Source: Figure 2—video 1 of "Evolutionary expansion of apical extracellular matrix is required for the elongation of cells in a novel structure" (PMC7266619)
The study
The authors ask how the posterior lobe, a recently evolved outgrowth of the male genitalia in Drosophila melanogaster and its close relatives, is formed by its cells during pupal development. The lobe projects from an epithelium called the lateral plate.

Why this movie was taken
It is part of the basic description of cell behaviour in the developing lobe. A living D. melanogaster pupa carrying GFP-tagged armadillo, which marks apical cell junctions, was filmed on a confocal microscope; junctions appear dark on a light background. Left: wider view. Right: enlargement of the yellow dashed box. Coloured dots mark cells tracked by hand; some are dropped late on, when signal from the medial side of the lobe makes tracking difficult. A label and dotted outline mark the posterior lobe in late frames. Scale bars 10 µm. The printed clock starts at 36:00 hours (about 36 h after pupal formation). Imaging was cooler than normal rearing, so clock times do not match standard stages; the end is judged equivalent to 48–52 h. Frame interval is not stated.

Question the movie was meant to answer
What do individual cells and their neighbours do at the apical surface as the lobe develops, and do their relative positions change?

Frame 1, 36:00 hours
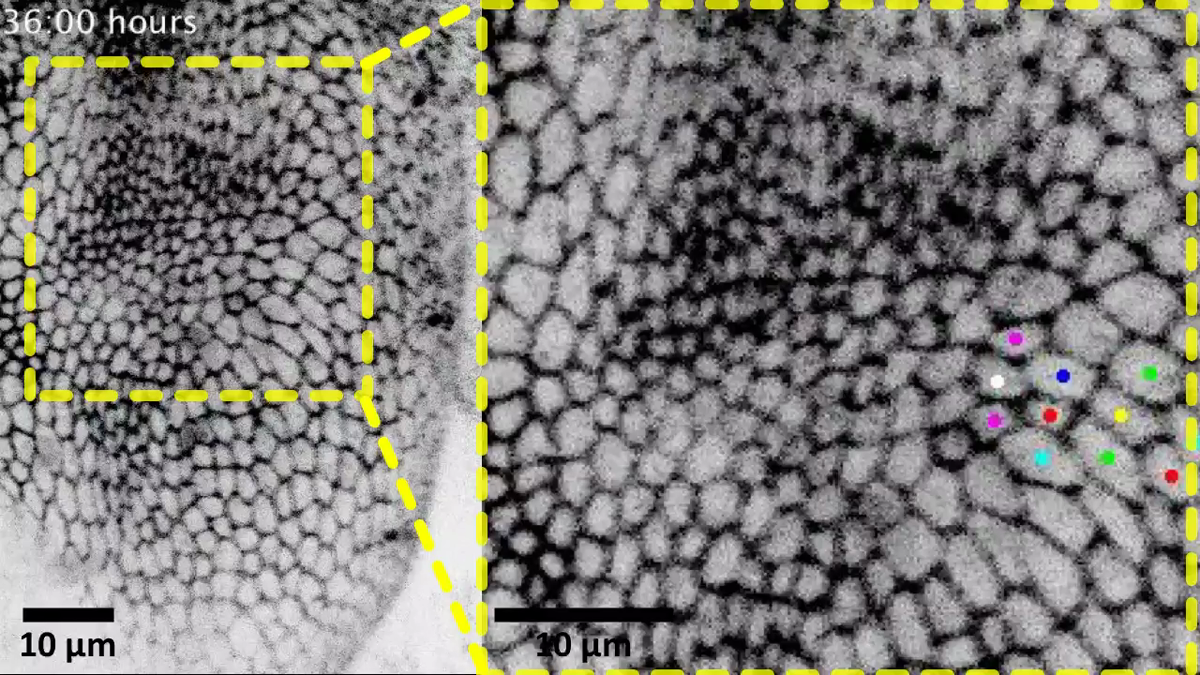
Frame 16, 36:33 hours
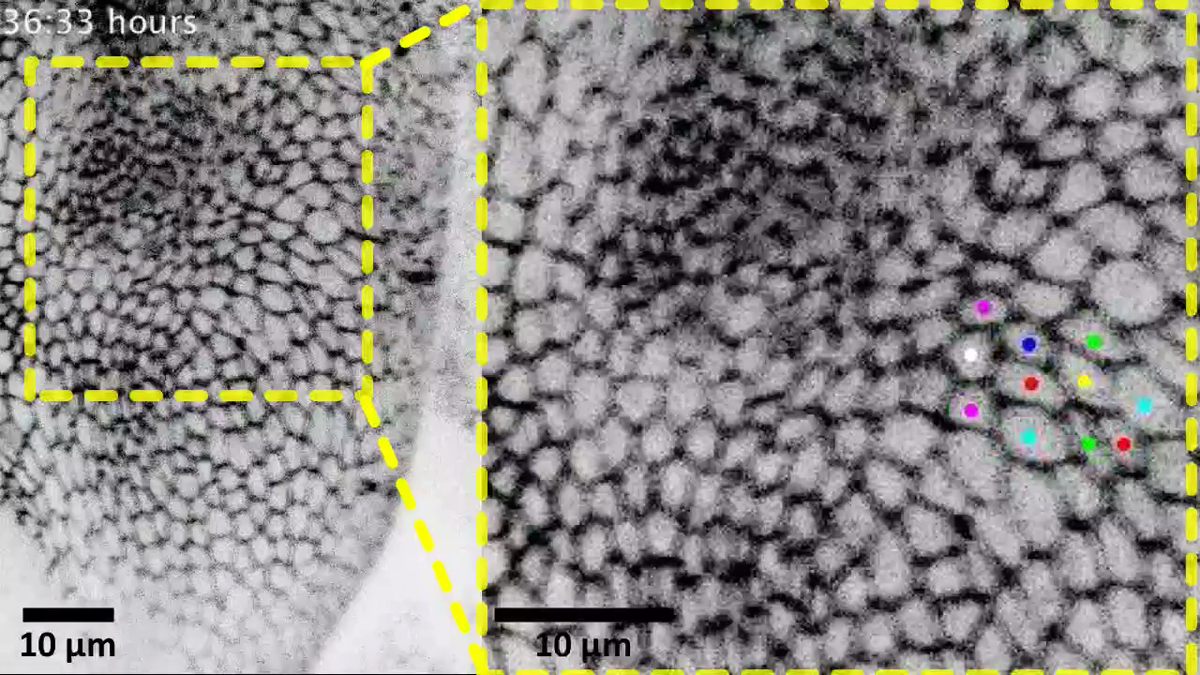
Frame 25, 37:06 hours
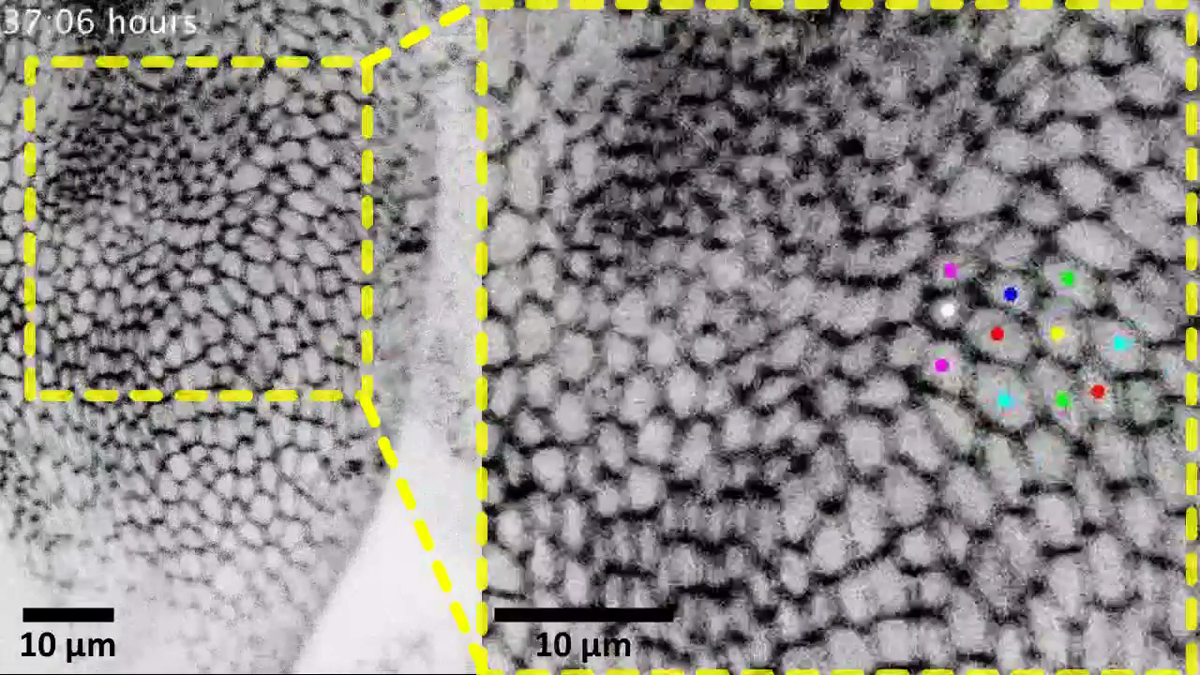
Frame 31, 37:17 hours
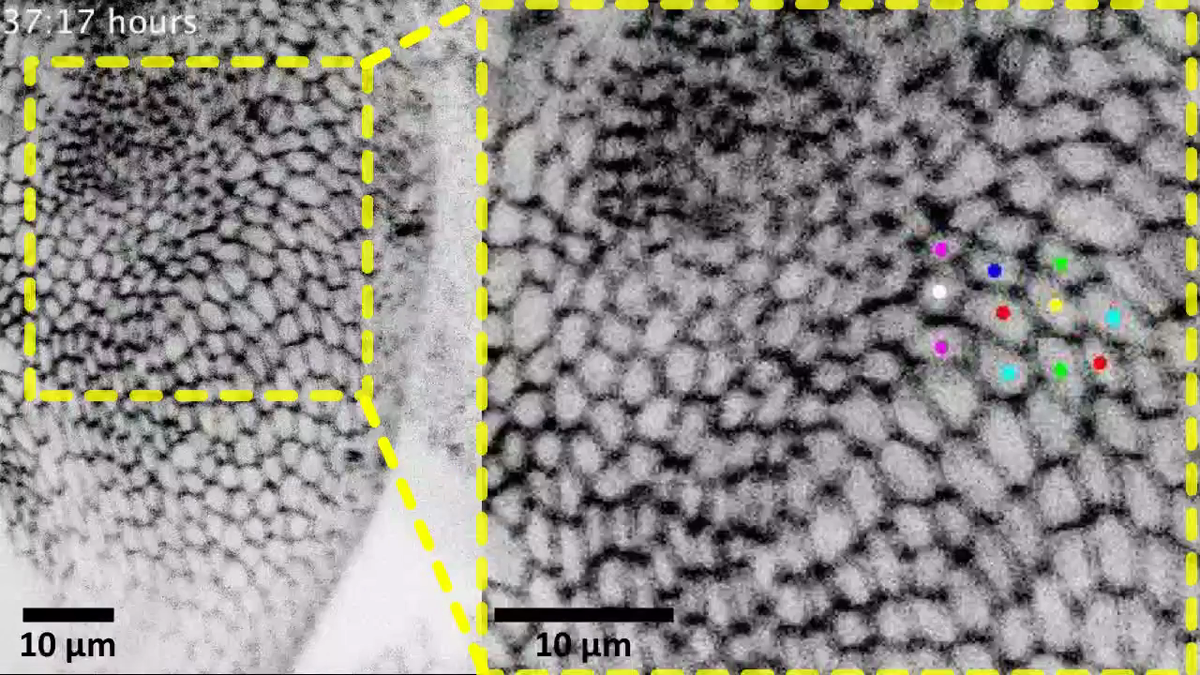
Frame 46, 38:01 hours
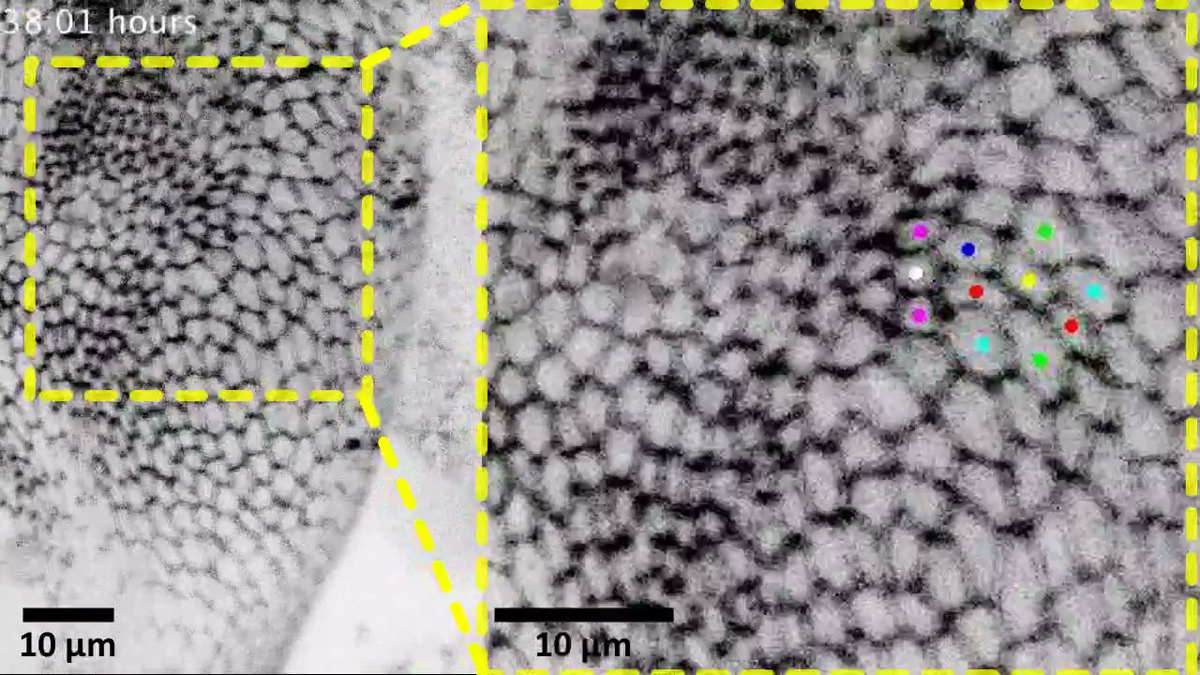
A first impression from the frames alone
Slowing slide of adjoining tissue past the plate, possibly the tail of genital rotation. Frames: the dense landmark beyond the free edge travels along the edge by roughly 20 µm over the first eight hours or so (rough reading from the wide view), fastest at the start and slower later. The tracked patch moves much less, and from about 40 h the two move in opposite directions. Cells near the patch are stretched along shared oblique axes in the first hours. Known: the male genitalia rotate by 360 degrees during pupal life, ending around this stage at normal temperature; cool imaging would delay it. Inference: early shear and neighbour spacing changes may be the end of rotation and not lobe morphogenesis.

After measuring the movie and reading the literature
Early slide is mostly the whole field moving
In one filmed pupa, the fast, slowing early slide is the whole field shifting together for about two hours, while a separate slow shear between inner and outer tissue lasts about ten hours longer and so does not look like the end of genital rotation.

Not tested, and not testable here: depth, image mirroring, a fixed reference on the abdomen, a second pupa, and reversed-rotation mutants. What follows is one pupa, with causes inferred.

The first reader saw a landmark slide past the lateral plate, fast then slow, and suggested the end of the 360-degree rotation of the male genitalia. The motion is present, but it is two motions mixed together.

In the first two hours the whole tissue sheet moves: 88 of 88 windows shift upward, with jumps right and then left. By 38.2 h the patch has moved 9.4 µm and the dense inner region 8.7 µm, so the patch does not lag. This block motion then stops and supplies the main 'fast, then slower' appearance. The pupa had been pushed into agar and its case opened, so settling is the simplest cause. A remnant of rotation is not excluded: rotation normally ends at 36-38 h, and the authors' dots turn about 7 degrees and stop near 38 h. But the turn is counter-clockwise on screen, whereas normal rotation is clockwise from behind.

Relative to the patch, another movement continues. A dark outer spot goes up in 10 of 10 bins, at 1.6-1.8 µm/h to 44 h and about 1.1 later; the dense region goes down in 10 of 10, though the first bin is essentially zero, rising from 0.5 to 2.4 and then 1.6-2.0 µm/h. The authors' dots as reference give the same signs. Outer windows agree in 74 of 84. Against a uniform slide, most of those windows are slower than the spot, a lower outer spot moves less, the outer part slows after 44 h, and the field is graded with no slip line.

A fading rotation should end with the block motion; this shear outlasts it by about ten hours. Rotation also involves the A8 ring, while plate and clasper share one A9 primordium. Early shared cell axes exist, but in the lower plate they outlast the block motion.

I read the lasting shear as local reshaping of plate, clasper and lobe, seen partly through projection of a curved, rising structure. The paper shows the separation and rise in fixed samples but does not report this motion. I found no published measurement in limited searches. The nearest paper opened is PMC4682055.

Practical point: raw displacement in the first two hours should not be read as tissue rearrangement.

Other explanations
(a) Tail of genital rotation contributes to the early block motion. For: rotation normally runs from about 24 h to 36-38 h APF (PMC4682055), so cool imaging could place its end here; motion decays within about 2 h; the dots turn about 7 deg and then stop. Against: normal rotation is clockwise from the posterior end (PMC6338758) but the turn here is counter-clockwise on screen, and mirroring could not be tested; 1-2 deg/h compares with an average of 26-30 deg/h implied by 360 deg in 12-14 h (inference), although a tail would be slower; sideways jumps. 20-25%.

(b) Tail of rotation causes the slide BETWEEN tissues (the reader's proposal). Against: A9 genitalia are turned by movement of the surrounding A8 ring; plate and clasper share an A9 primordium (PMC10937369) and should turn together; the inner slide grows after the block motion ends and the outer one lasts to about 48 h. For: the outer part does slow, but only after 44 h. About 5%.

(c) Tilt or focal change imitates much of the shear. For: inner and outer tissue lie at different heights; a graded field is what tilt of a curved surface could give; projection handling is not stated. Against: inner total 17 µm and spot 18 µm, sustained for hours. Untested; about 40%.

(d) Tracking error. Against: the synthetic control was recovered and the authors' dots give the same signs and similar rates in 6 of 6 periods for both landmarks. Under 5% for the sign.

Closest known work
Nearest: PMC4682055 (opened). Genitalia rotate 360 deg clockwise, about 24 to 36-38 h APF, by A8 cell intercalation. Same: organ and approximate end time. Differs: A8 ring around the genitalia, not shear within A9; direction opposite to the on-screen turn here, subject to mirroring.
PMC6338758 (opened): clockwise seen from the posterior end; Myo31DF mutants reverse.
PMC5516087 (opened): vertex model of that rotating ring.
PMC10937369 (opened): staged atlas of plate-clasper cleavage and lobe emergence from a shared A9 primordium; no tissue velocities in the passages read.
PMC7266619 (source, opened): lobe by cell elongation; no shear or drift measurement.
PMC7255797 (not opened): commentary on the source.
Left as new: only the measured relative displacement within the plate/clasper field, in one pupa.

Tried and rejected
Rotation as cause of the lasting shear: rejected, relative motion outlasts the block motion. Rotation centre from velocity/turn ratio: abandoned, the two early hours give roughly 230 and 90 µm from the fits in a check (inference). Lower outer spot: lost at the dashed overlay; used only to 39.7 h and after 42 h, and its weaker motion counts against a uniform outer slide. First two dot time points: discordant turn (-11 deg by 36.9 h with 8 dots), so 36.55 h onward used. Shared cell axes as evidence of rotational shear: not supported, since lower-plate alignment outlasts the block motion and its axis (67-71 deg, y down) is not the stretch axis expected from this shear (about -45 deg; inference). Earlier wording that the relative slide 'does not slow' was narrowed: the outer part slows after 44 h. Mirror-handedness from other movies: no usable landmark seen.

